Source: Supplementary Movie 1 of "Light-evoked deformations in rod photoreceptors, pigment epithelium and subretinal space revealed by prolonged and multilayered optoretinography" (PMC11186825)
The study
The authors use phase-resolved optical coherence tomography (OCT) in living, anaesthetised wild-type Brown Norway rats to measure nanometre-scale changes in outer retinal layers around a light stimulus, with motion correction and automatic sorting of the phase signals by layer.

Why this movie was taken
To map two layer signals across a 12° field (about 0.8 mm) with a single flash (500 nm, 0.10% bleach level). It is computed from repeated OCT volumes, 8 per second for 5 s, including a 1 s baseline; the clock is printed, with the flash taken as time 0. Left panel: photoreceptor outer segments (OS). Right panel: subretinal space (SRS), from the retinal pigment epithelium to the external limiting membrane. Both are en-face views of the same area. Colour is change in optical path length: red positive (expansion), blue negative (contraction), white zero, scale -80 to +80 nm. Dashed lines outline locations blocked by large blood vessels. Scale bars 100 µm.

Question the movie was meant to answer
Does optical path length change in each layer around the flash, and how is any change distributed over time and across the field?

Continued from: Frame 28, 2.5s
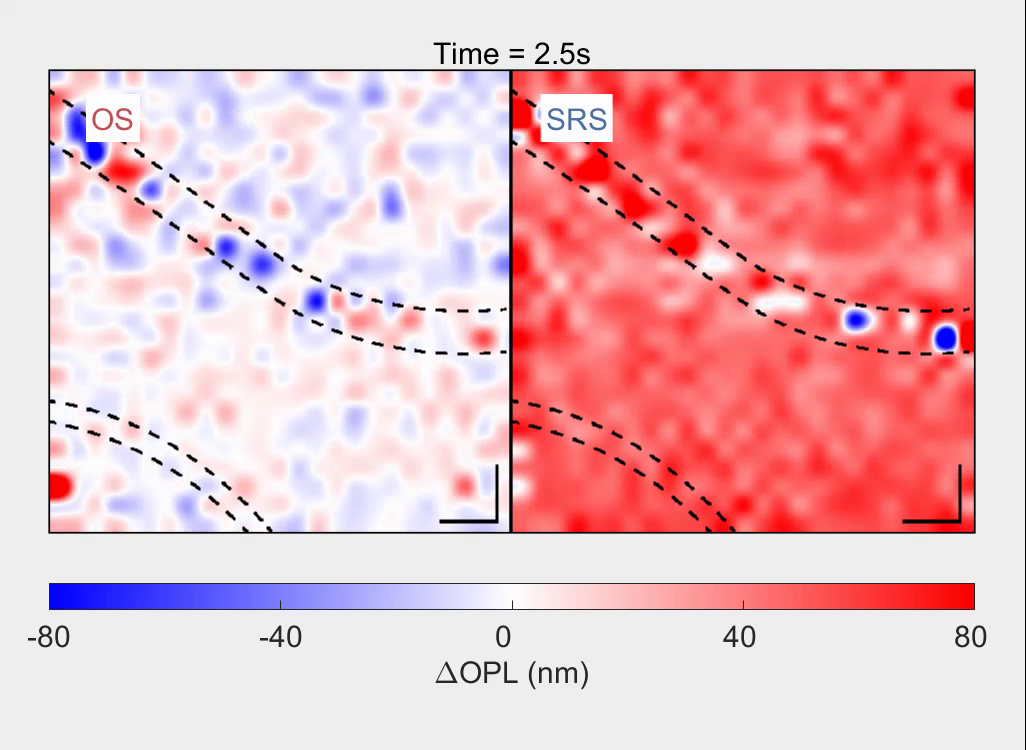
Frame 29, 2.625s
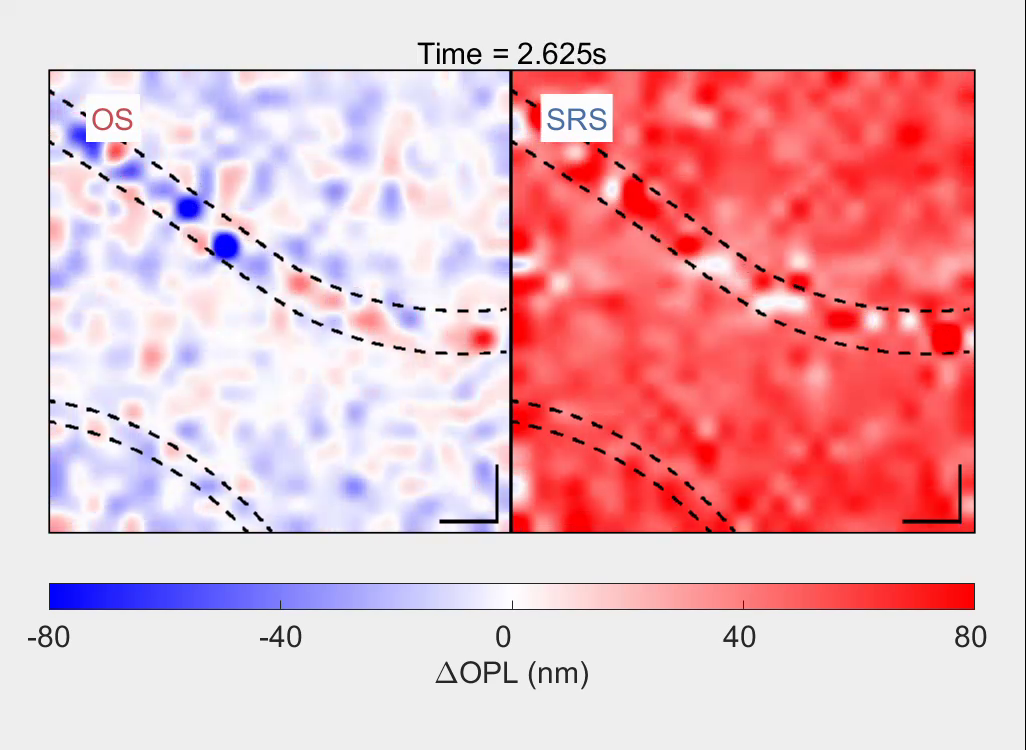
Both layers move appreciably in this eighth of a second: the subretinal space gains about 4 nm, to 53 nm, and the rod outer segments drop about 4 nm, to an average just below their dark length. The field average usually shifts by only 1 to 3 nm between volumes, so this is one of the larger steps since the early response. The subretinal gain is a little larger below the larger vessel, especially around the smaller one, where expansion nears 58 nm. Fluid is therefore probably still accumulating.

Negative patches in the outer segments now dominate below the larger vessel as well as above it, which weakens the earlier hint that shortening was confined to the upper rods. The outer segments may be passing below their dark length, perhaps through water loss or compression by the swollen surroundings. Because the two steps are equal and opposite, part of this jump could also be a shared phase offset. At the vessel's far end, one subretinal spot flips from strongly negative to strongly positive within a single volume, too abruptly for tissue movement and consistent with a phase error under flowing blood.

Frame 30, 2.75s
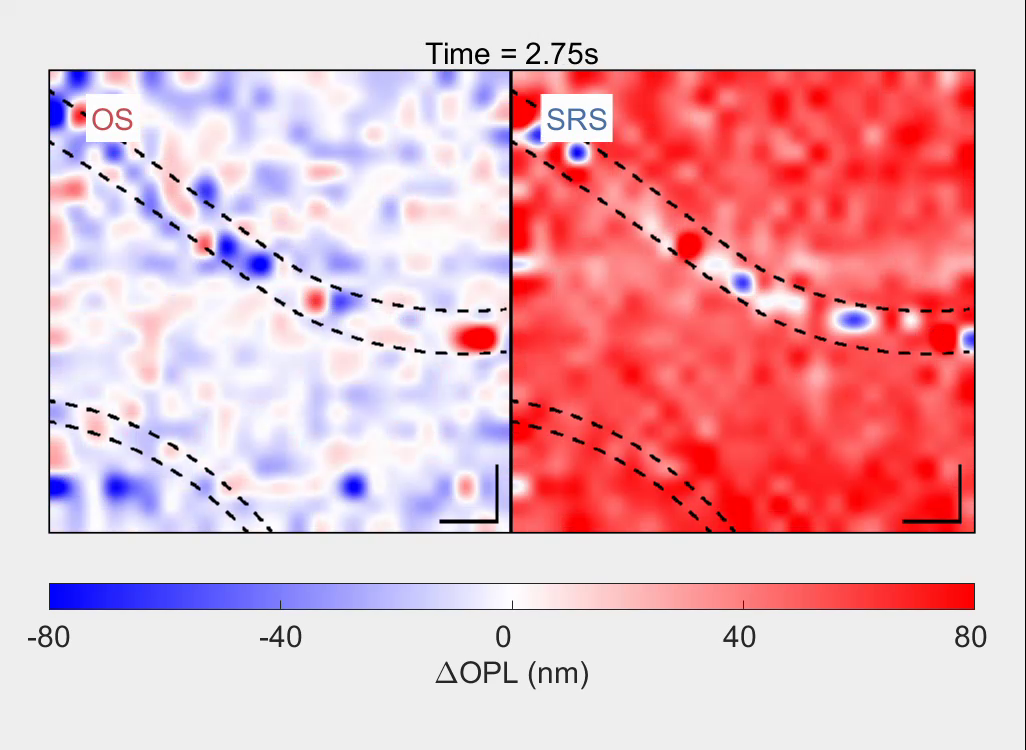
The subretinal space keeps gaining optical path, now averaging about 55 nm, with the lowest part of the field ahead at about 60 nm. The step is only some 2 nm, but it extends a rise present in every volume since the flash, which fits fluid entry that still exceeds removal. The tissue flanking the larger vessel is the least expanded, at roughly 47 to 51 nm. Local differences in pigment epithelial transport or tissue stiffness could cause this, but poorer measurement beside the vessel is at least as likely.

The rod outer segments slip another nanometre, to about 5 nm below their dark length, equally on both sides of the vessel and mixed with positive patches, so shortening below baseline is becoming more plausible. The new strongly negative spots in the lower outer segments appeared within one volume and lie along nearly one line, which points to phase errors rather than groups of rods suddenly contracting.

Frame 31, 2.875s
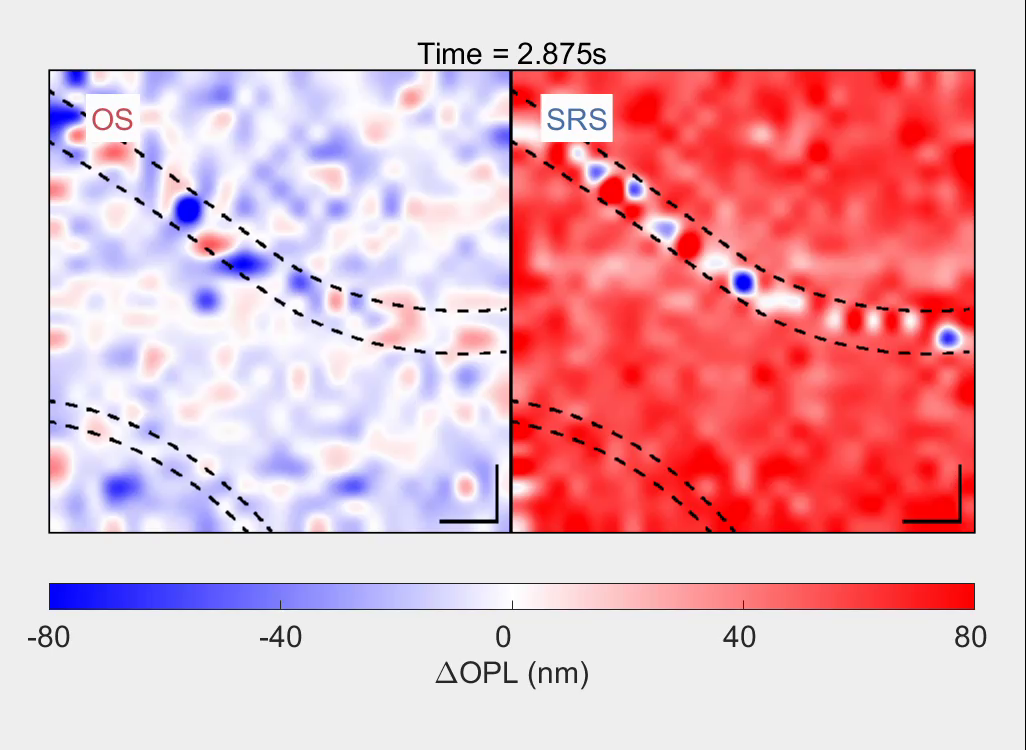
The outer retina continues its slow drift: the subretinal space reaches about 57 nm on average, and the rod outer segments fall to about 7 nm below their dark length. Subretinal tissue well above the larger vessel is now as expanded, at about 60 nm, as the lowest part of the field, while the bands flanking the vessel stay lower, at about 48 to 52 nm. The pattern is therefore less a lower-field lead than a deficit beside the vessel, which favours fluid gain shared across the lit field with poorer measurement, or a real local difference, near the vessel.

The outer segments' negative lean has lasted through several volumes on both sides of the vessel and now covers nearly four fifths of the area, which random noise alone would be unlikely to produce. Slight shortening below the dark length, through water loss or compression, is therefore more plausible, though positive patches still interrupt it. The strong negative spots in the lower outer segments have weakened, as expected of phase errors.

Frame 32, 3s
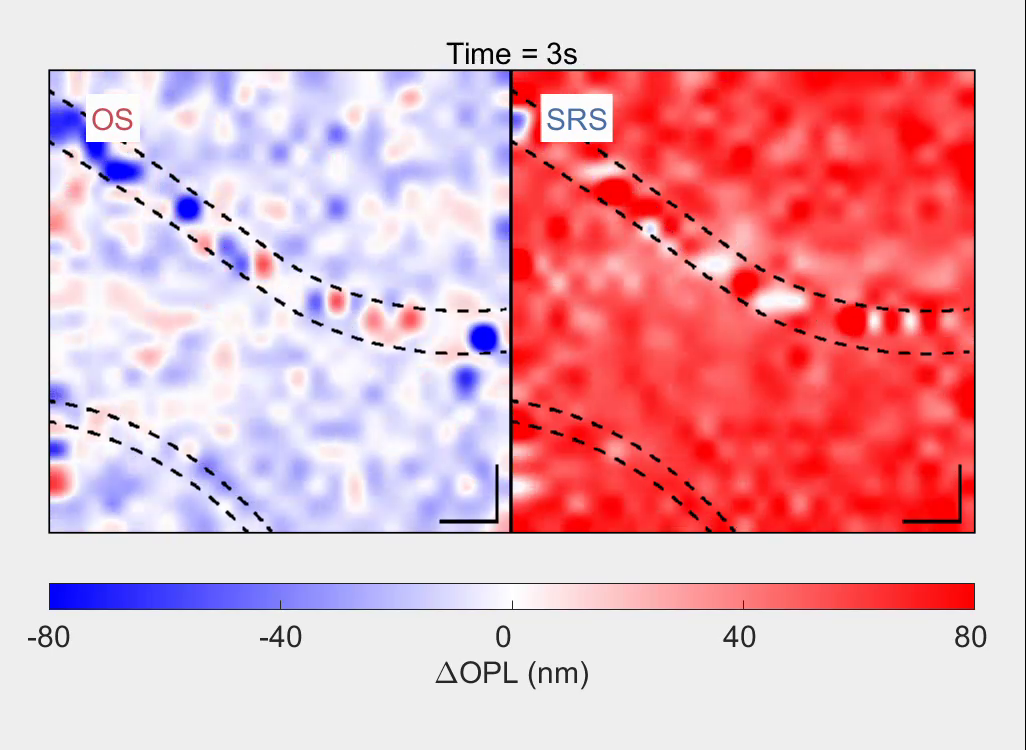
The outer retina keeps drifting in the same directions: the subretinal space edges up to about 58 nm, similar on both sides of the larger vessel, and the rod outer segments fall to between 8 and 9 nm below their dark length. Any fluid still entering around the rods now only slightly exceeds removal or tissue resistance, and nothing has started to reverse.

The outer segments' negative lean covers about four fifths of the field, with weak positive patches still scattered through it. It has deepened at each volume since 2.5 s, when the average was near zero, so it is moving together with the subretinal expansion rather than holding steady. Slight shortening below the dark length is now the best reading, perhaps because swollen surroundings compress the outer segments or draw water from them; an index change or slow phase drift could look the same. Spots along the vessel again change sign within one volume, as expected of phase errors.

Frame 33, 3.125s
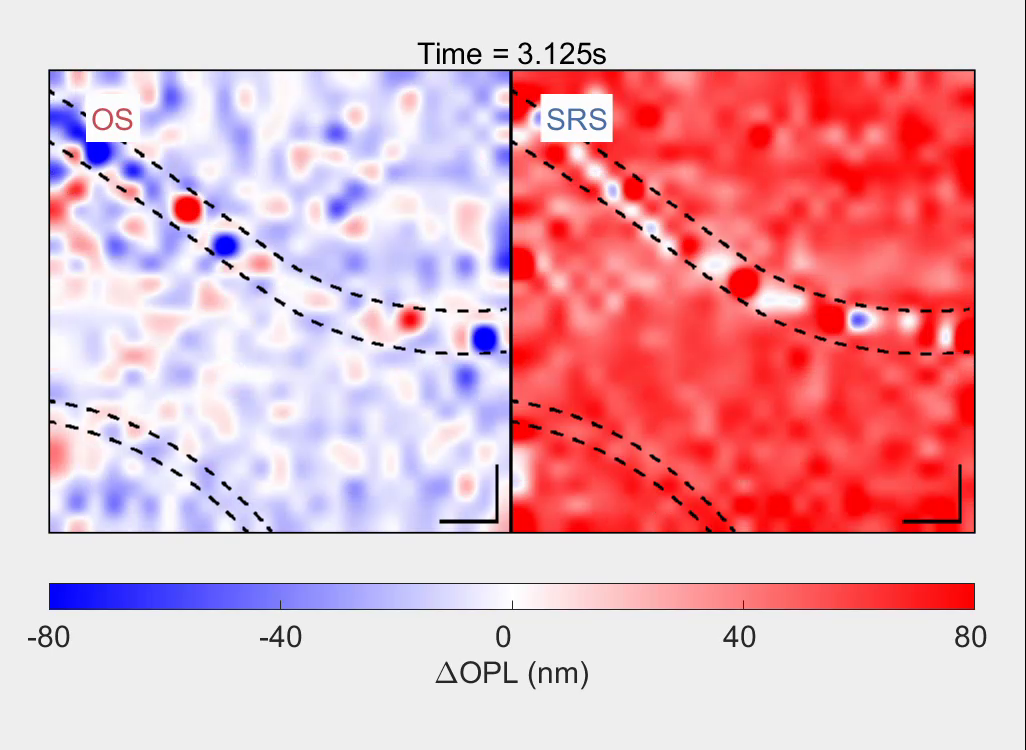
The outer retina pauses over this eighth of a second: the subretinal space stays near 57 to 58 nm on average, and the rod outer segments hold at between 8 and 9 nm below their dark length. The pause in both layers together is too short to call a plateau; fluid gain may be close to balance with removal, or this may be one flat step within a continuing drift. Mouse rods recover with a slow time constant near 0.75 s after flashes above about 5,000 photoisomerizations (PMC7014685), so these rods may still be saturated or only starting to recover, and the light-driven ion changes thought to sustain the expansion would largely persist.

Several more weak positive patches break up the outer segments' negative lean above the larger vessel, yet the average there stays near -10 nm. The subretinal tissue just below one end of that vessel remains patchy and less expanded, at about 45 nm, perhaps because the measurement is poorer there. Within the vessel, one outer segment spot flips from strongly negative to strongly positive, consistent with a phase error, not rods moving.

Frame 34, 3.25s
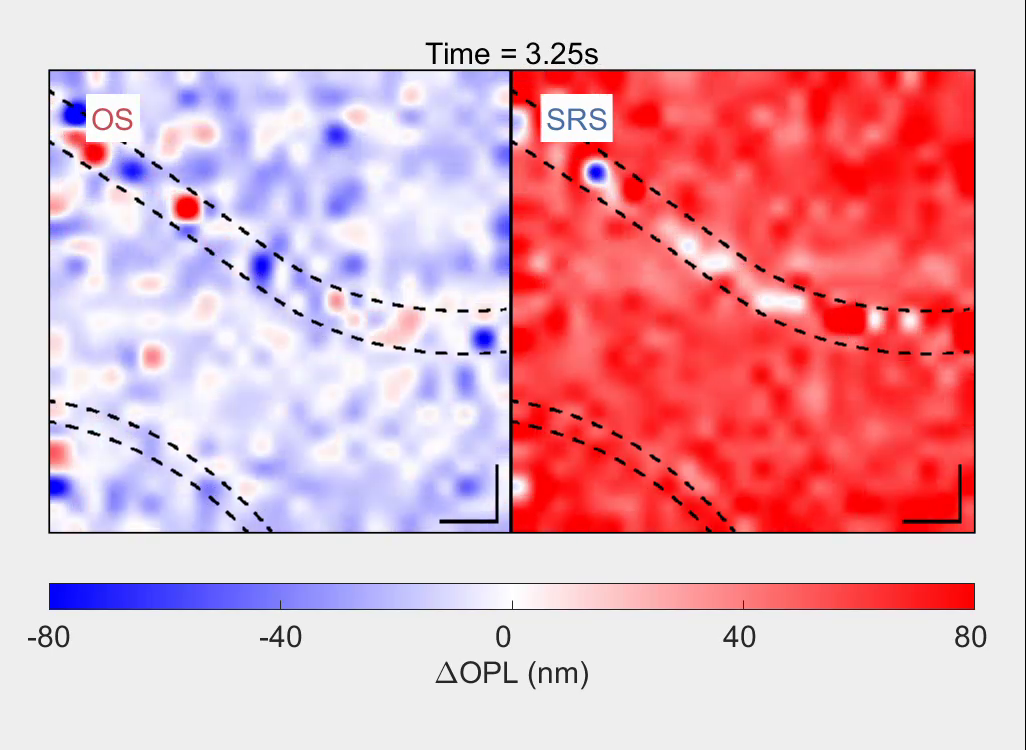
The slow drift resumes. The subretinal space gains about 2 nm, to 59 nm, so the pause at 3.125 s was not the start of recovery and fluid gain around the rods probably still slightly exceeds removal. The tissue just below one end of the larger vessel has evened out in part, but at roughly 50 nm it is still less expanded than tissue farther below, near 60 nm. The patchiness that came and went in 125 ms is probably measurement noise, whereas the lasting deficit beside the vessel could be either poor measurement there or a real local difference.

The rod outer segments drop by about 3 nm, to nearly 12 nm below their dark length, as many of the weak positive patches that appeared at 3.125 s fade on both sides of the vessel. About nine tenths of the field is now negative, so the interruption was probably noise and shortening below the dark length gains real support. Water loss or compression by the expanded surroundings could cause it; slow phase drift or an index change remains possible.

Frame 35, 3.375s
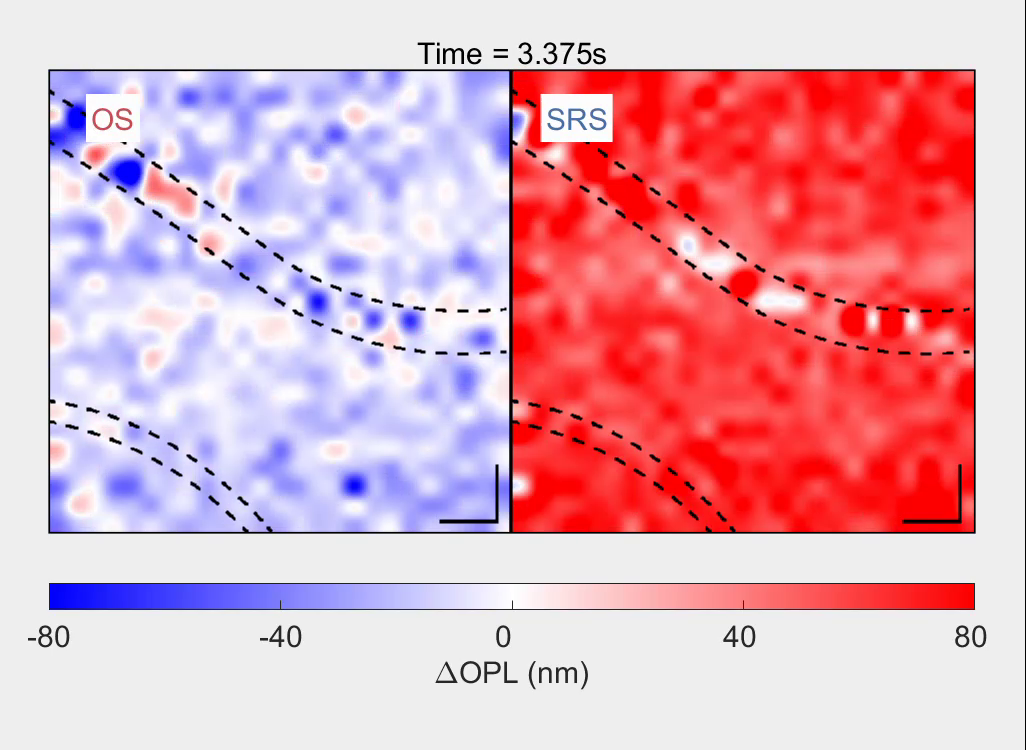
The subretinal space edges upward again, to about 62 nm, with more strongly expanded patches above the larger vessel and around the smaller one. The step of some 2 to 3 nm repeats the previous one, so this late phase is a slow creep rather than a strict plateau, with fluid gain around the rods still slightly ahead of removal or tissue resistance. Nothing has begun to recover.

The rod outer segments fall further, to about 14 nm below their dark length. The shortening is strongest well above the larger vessel and in the lowest part of the field, at 15 to 16 nm, while a band just below the vessel is weaker, at about 11 nm, but still clearly negative. Its steady growth over many volumes favours shortening below the dark length, probably by water loss or compression, though slow phase drift or an index change is not excluded. The subretinal space is likewise most expanded away from the vessel, so the weaker band may reflect poorer measurement beside it rather than rods that behave differently.

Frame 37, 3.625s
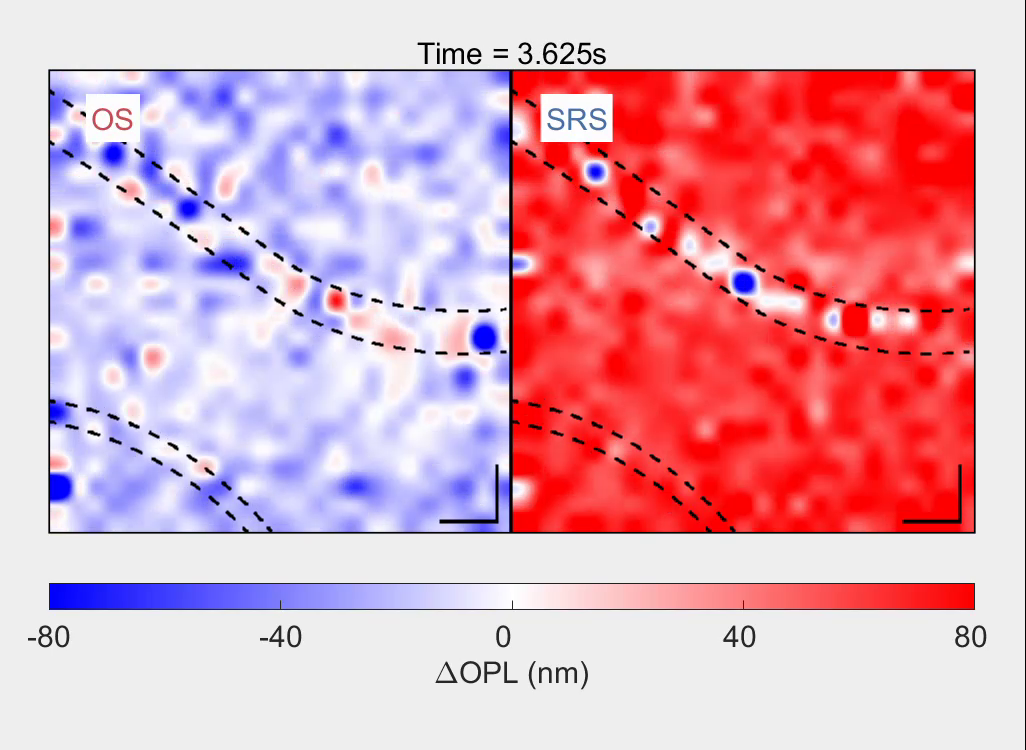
The outer retina nears the limit of its late light-driven change: the subretinal space averages about 63 nm on both sides of the larger vessel, its highest level in the record so far, up less than 2 nm in the last quarter second. About a sixth of the points now lie near or beyond the top of the scale, so the true average may be slightly higher. The creep suspected at 3.375 s is confirmed but is slowing, with fluid gain around the rods now close to balanced by removal or tissue resistance. No recovery has begun.

The rod outer segments reach about 15 nm below their dark length, with more than nine tenths of the field negative. The band just below the larger vessel, weaker at 3.375 s, now reads about 13 nm below, so a shortening shared across the field fits best. It has grown alongside the subretinal expansion and is now nearly as large as the early swelling. Water loss or compression could cause it; slow phase drift or an index change remains possible.

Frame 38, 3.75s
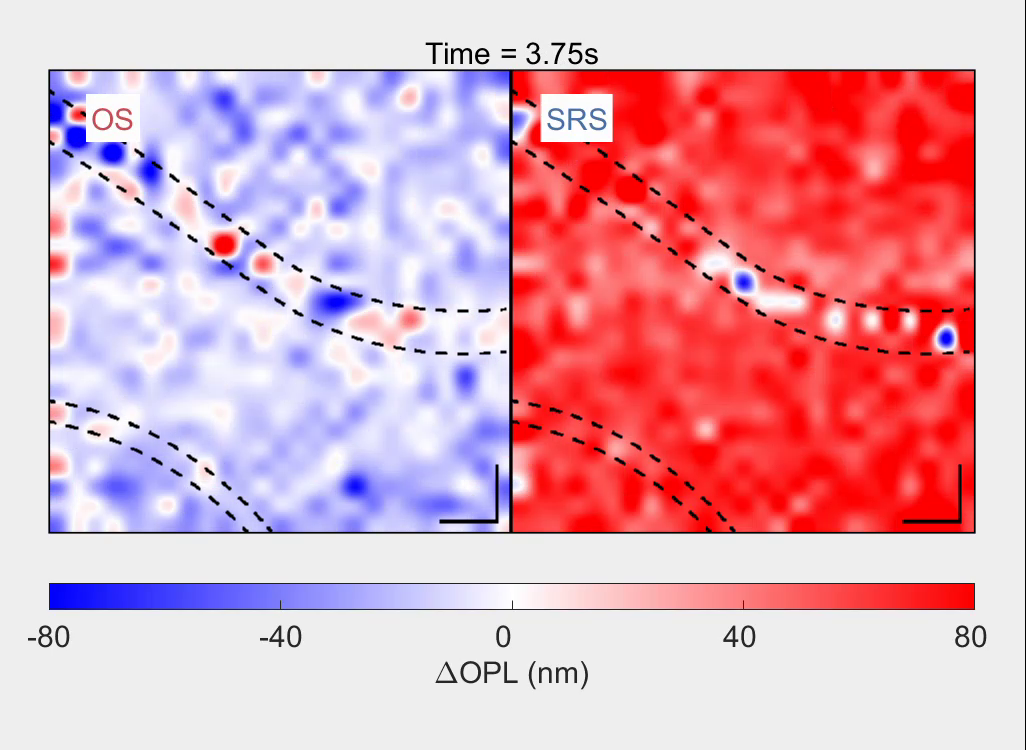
The outer retina shows no resolved change over this eighth of a second. The subretinal space stays expanded at about 62 nm across the field, neither extending the slow creep nor clearly starting to recover, so the fluid or tissue change behind it probably still persists nearly four seconds after the flash.

The rod outer segments also hold, at about 15 nm below their dark length on both sides of the larger vessel, interrupted by a few scattered positive patches. The early swelling has therefore not returned, and the shortening has stopped deepening at the same time as the subretinal creep has stalled, which suggests a shared cause.

Two stronger negative outer segment spots, one just below the larger vessel and one lower in the field, keep their places. Locally shortened rods are possible, but a lasting phase offset could look the same. Within the vessel, another spot flips from strongly positive to strongly negative, as expected of phase error.

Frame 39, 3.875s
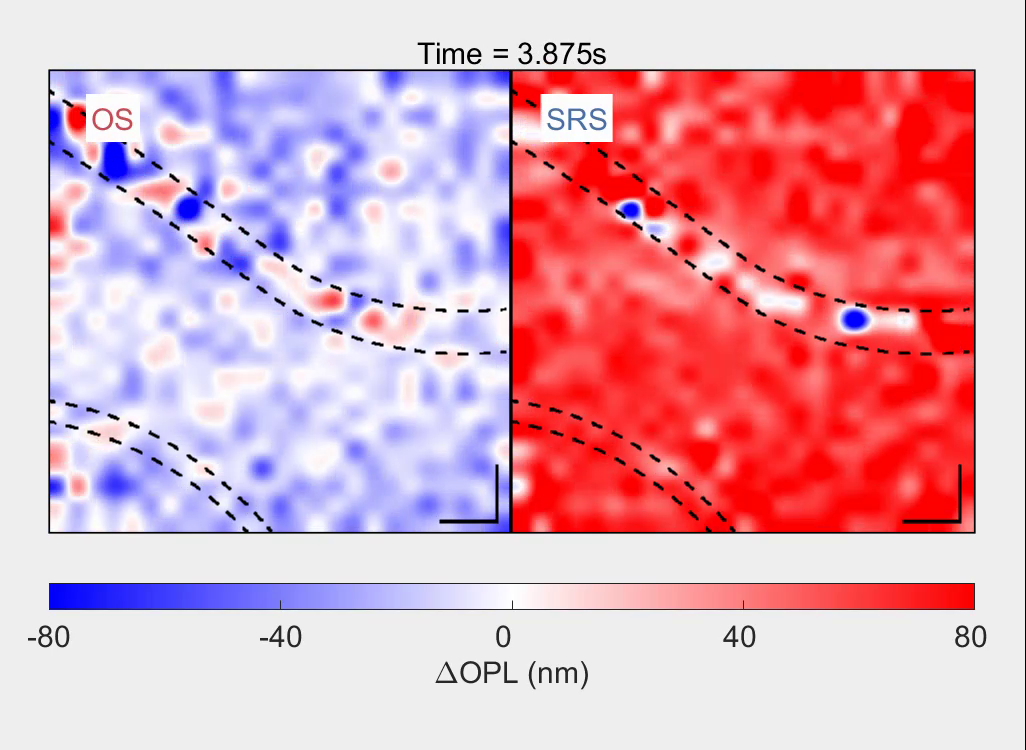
The outer retina stays in the same late light-driven state. The subretinal space remains expanded at about 62 nm on both sides of the larger vessel, and the rod outer segments remain about 15 nm below their dark length. Neither layer moves beyond the variation between volumes, so the fluid or tissue change thought to sustain the subretinal expansion has not begun to reverse. With the 5 s record essentially over, its recovery time remains unknown.

The two stronger negative outer segment spots that held their places at 3.75 s have now weakened within one volume, so locally shortened rods are less likely there than phase errors. The broad shortening persists despite this turnover and still covers more than nine tenths of the field, which favours a change shared by the rods, probably by water loss or compression. Slow phase drift or an index change is still not excluded.

